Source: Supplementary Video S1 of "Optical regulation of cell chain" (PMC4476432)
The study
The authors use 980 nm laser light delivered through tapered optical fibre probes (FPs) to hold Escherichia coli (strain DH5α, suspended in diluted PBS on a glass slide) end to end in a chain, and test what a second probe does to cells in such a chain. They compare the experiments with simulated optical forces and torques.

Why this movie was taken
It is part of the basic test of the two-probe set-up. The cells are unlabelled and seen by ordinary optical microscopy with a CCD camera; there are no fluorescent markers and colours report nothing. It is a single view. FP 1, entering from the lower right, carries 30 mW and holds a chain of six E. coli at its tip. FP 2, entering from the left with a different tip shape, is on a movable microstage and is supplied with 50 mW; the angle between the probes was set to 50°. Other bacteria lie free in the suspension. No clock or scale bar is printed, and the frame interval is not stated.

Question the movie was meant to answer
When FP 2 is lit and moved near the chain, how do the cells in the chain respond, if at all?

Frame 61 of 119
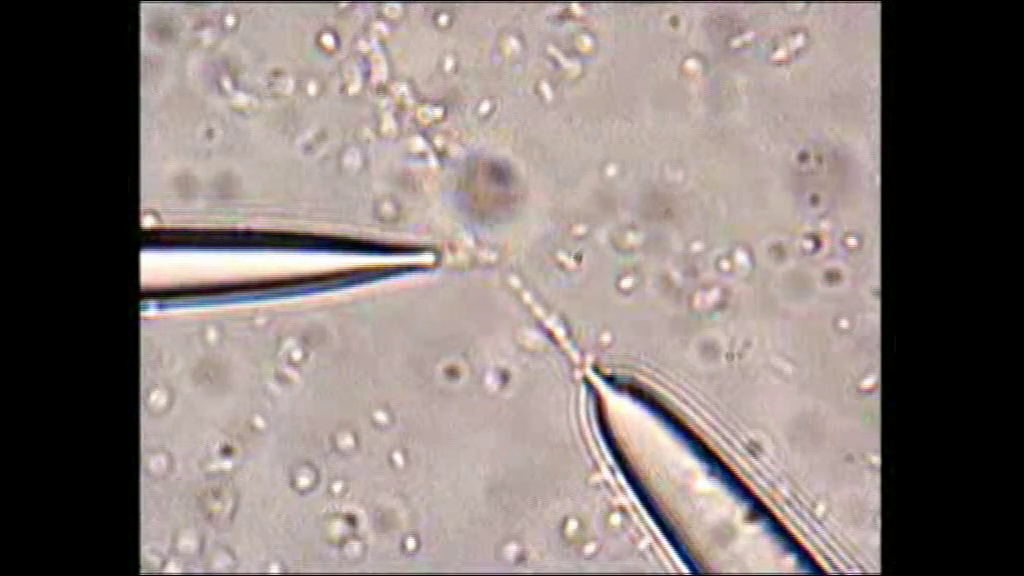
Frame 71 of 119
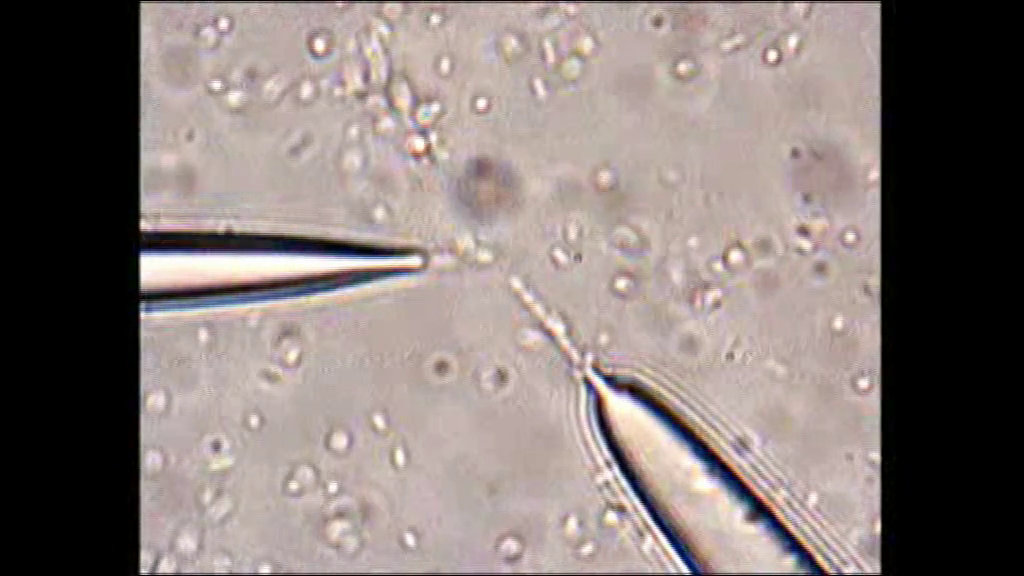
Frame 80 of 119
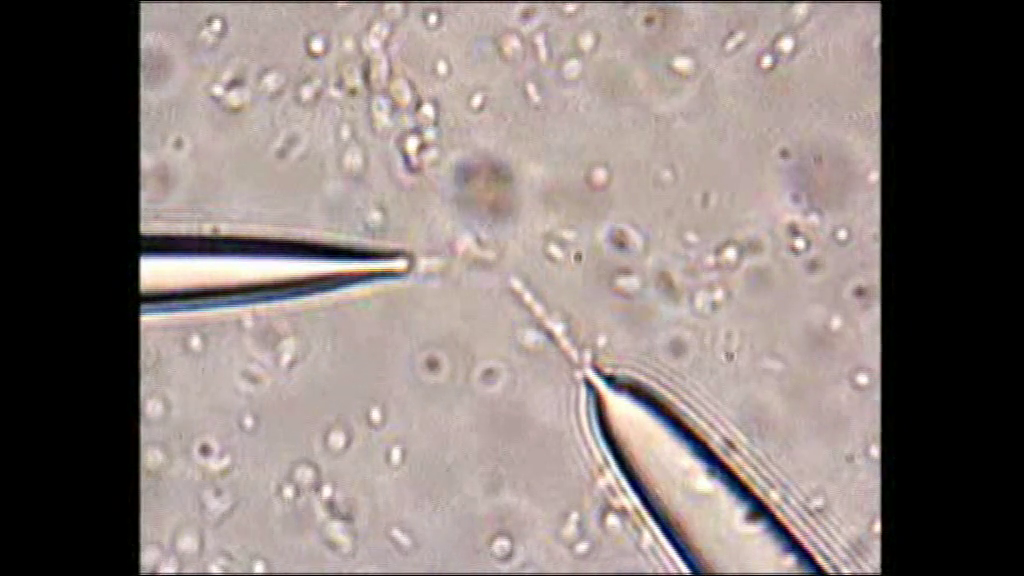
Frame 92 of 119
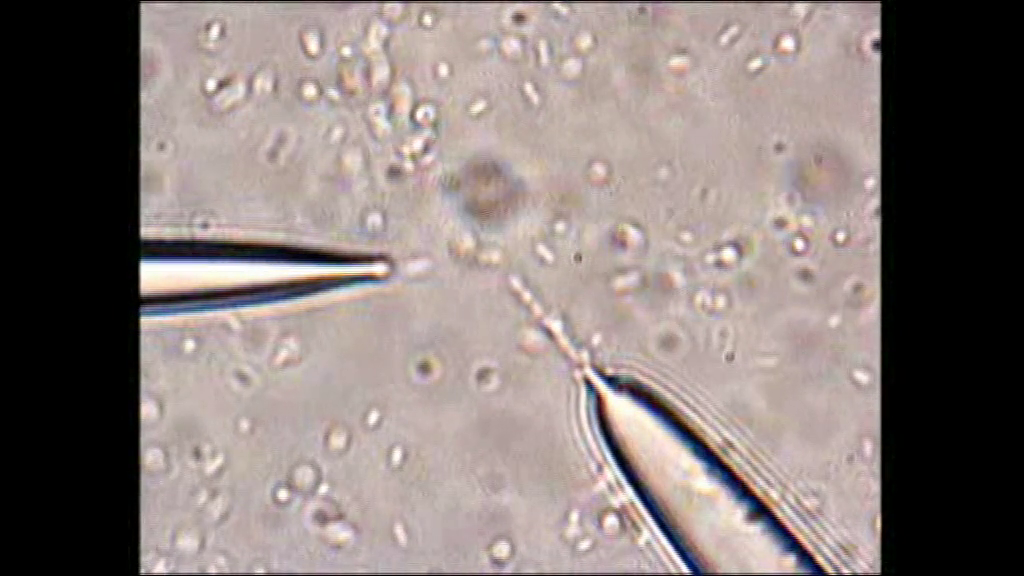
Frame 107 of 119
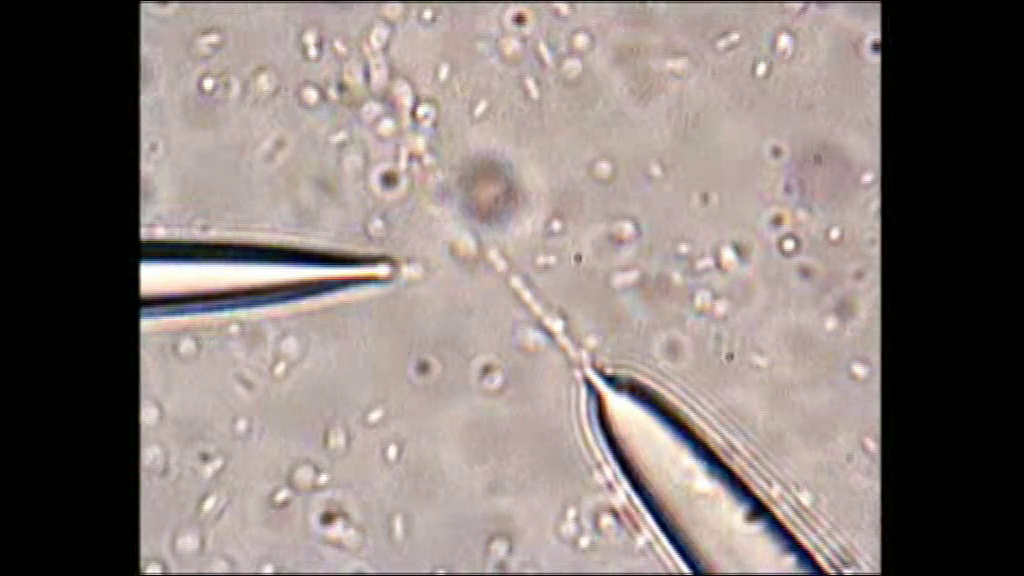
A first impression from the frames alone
The fifth cell is lost and regained abruptly, at about the same half-cell gap but very different FP 2 distances. Frames show the fifth cell sliding out to a gap of about half a cell length, then swinging off FP 1's axis within two or three frames (53-55). It stays loose near the chain end for about 40 frames, then swings back within about one frame (94-95), again across a gap of about half a cell. FP 2 is close at the loss and nearly three cell lengths away at the return. Established: a dielectric rod turns to align with the stronger guiding field. Inference: the rod has two alignment states with a threshold, and the light leaving the last pole may have a capture range of about half a cell. Such a threshold would make the chain self-repairing, and the stated aim of testing the response does not cover this. One loss and one return cannot establish hysteresis.

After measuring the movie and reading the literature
Fifth cell is towed off, then rejoins
When a second light fibre pulled the last bacterium off a chain, the next one was drawn along and turned out of line, and it swung back once the second fibre had left; one loss and one return cannot show that the chain has a built-in switch.

What cannot be decided comes first: the cause. There is 1 loss and 1 return of 1 cell, fibre 2 was not cycled, and its power is not recorded frame by frame.

What is seen: six E. coli hang in a row from fibre 1. Fibre 2 takes the sixth and backs away. The fifth slides out, turns from 49° to 28° in two frames after frame 53, then needs a dozen more to reach fibre 2's direction. From about frame 78 it moves back, swings from about 0° to 42° in two frames after frame 93, and stays 9-12 px short of flush to the end. The pole gap is alike only in mid-swing. The cell's centre distance from the chain's end is alike at both swings, about 26-27 px, though fibre 2 is twice as far at the return. That part of the first reader's account holds, for 1 event each way.

What is inferred: a tow and a release. For a while cell 6, a yellowish body and cell 5 form a line along fibre 2's axis. Over frames 45-70 cell 5 keeps a constant 48-53 px from fibre 2's tip while leaving the chain; then the distance grows and cell 5 turns back. Fibre 1's weak light beyond the last cell would suffice to recover it: chains of another bacterium are loosest at their free end.

Several measurements count against this or remain awkward. The liquid drifted left too, at a similar pace, and stopped near the return. After removing slow trends, drift no longer predicts cell 5's speed, but neither does fibre 2's. The paper blames a sideways shift of fibre 2; most of that shift came after the loss. Its calculated torque on cell 5 has the opposite sign to the turn seen. The yellowish body hardly moves when cell 5 swings back, so they are not rigidly joined.

The threshold reading is untested. In Video S3, 1 outer cell turns off axis with fibre 2 still and almost no flow, and without first opening a comparable gap. In S2 a cell returns from contact, more slowly, with fibre 2 off. Neither repeats the paired event: 0 of 2 movies.

The paper, all eight figures seen, reports cell 5's rotation (Fig. 3e) but not its return, which Fig. 3f seems to show. What is left as new is one measured return: a modest example of known trapping.

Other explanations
1. Fixed threshold or capture range at the chain's end (first reader), about 15%. For: centre distance equal within 1 px at 1 loss and 1 return, with FP 2 at twice the distance. Against: n = 1 each way; slow turning after the loss; incomplete return; in S3 1 of 1 outer cell turned from 63° to 96° in f244-260 while its centre stayed 9.5-10.5 half-size px from the next bead, so without a comparable gap (blob centroids in a check, some merged). Smooth torque balance would also give a quick swing.
2. Liquid drift, about 15% as main cause. For: drift is strong at loss and near zero at return; the estimated drag of about 0.008 pN (assuming 119 frames span 5 s) is not negligible on the published stiffness. Against: after detrending, drift and cell-5 velocity give r = 0.27, within the shifted null (-0.51 to 0.44); return motion starts while drift is still -0.35. S2 does not settle it: its drift was weaker (-0.25 to -0.39), correcting my earlier 'similar size'.
3. Rigid attachment to the yellowish body: disfavoured, under 10%. They touch in f55-93, but the body moves about 1 px while cell 5 swings in f93-96. A loose contact remains possible.
4. FP 2 power turned down near f90: cannot be tested; cell 6 keeps its angle. About 5%.
5. Splice or tracking artefact: under 3%.

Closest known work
Nearest: PMC4476432 (opened, full text), the same movie: rotation of cell 5, torque threshold, realignment with FP 2 off. Left as new: 1 measured return of cell 5, with the gap, centre distance and FP 2 offset.
PMC12310765 (opened, passages): P. aeruginosa chains between fibres, cells act as lenses, loose-end cells move more; no loss and return.
PMC7074902 (opened, passages): review; light passed along E. coli extends the trap; a bacterium 1.3 µm from a bare tip is caught within 1 s.
PMC6911073 (opened, passages): aligning E. coli in tweezers; no chain.
Six searches over open papers found nothing closer.

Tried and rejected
Drift as the main cause: raw r = 0.62 with cell-5 velocity fell to 0.27 after detrending, inside the null; demoted. Drift against gap: r = -0.13. Authors' -y shift as trigger: only 3.6 px by the loss. First FP 2 tip track was noisy; replaced by a template track, and the two differ by up to about 10 px. Free single-rod fit failed after f71. In the three-body fit the yellowish body often sits at its bounds, so it was located by brightness centroid instead. S2 rod fit: angle from about -17° at f33 to about 43° at f50; frames 39-46 fit poorly and are not used. Dark dot in S2 and S3 is a fixed speck. FP 2 power cannot be read from cell 6.

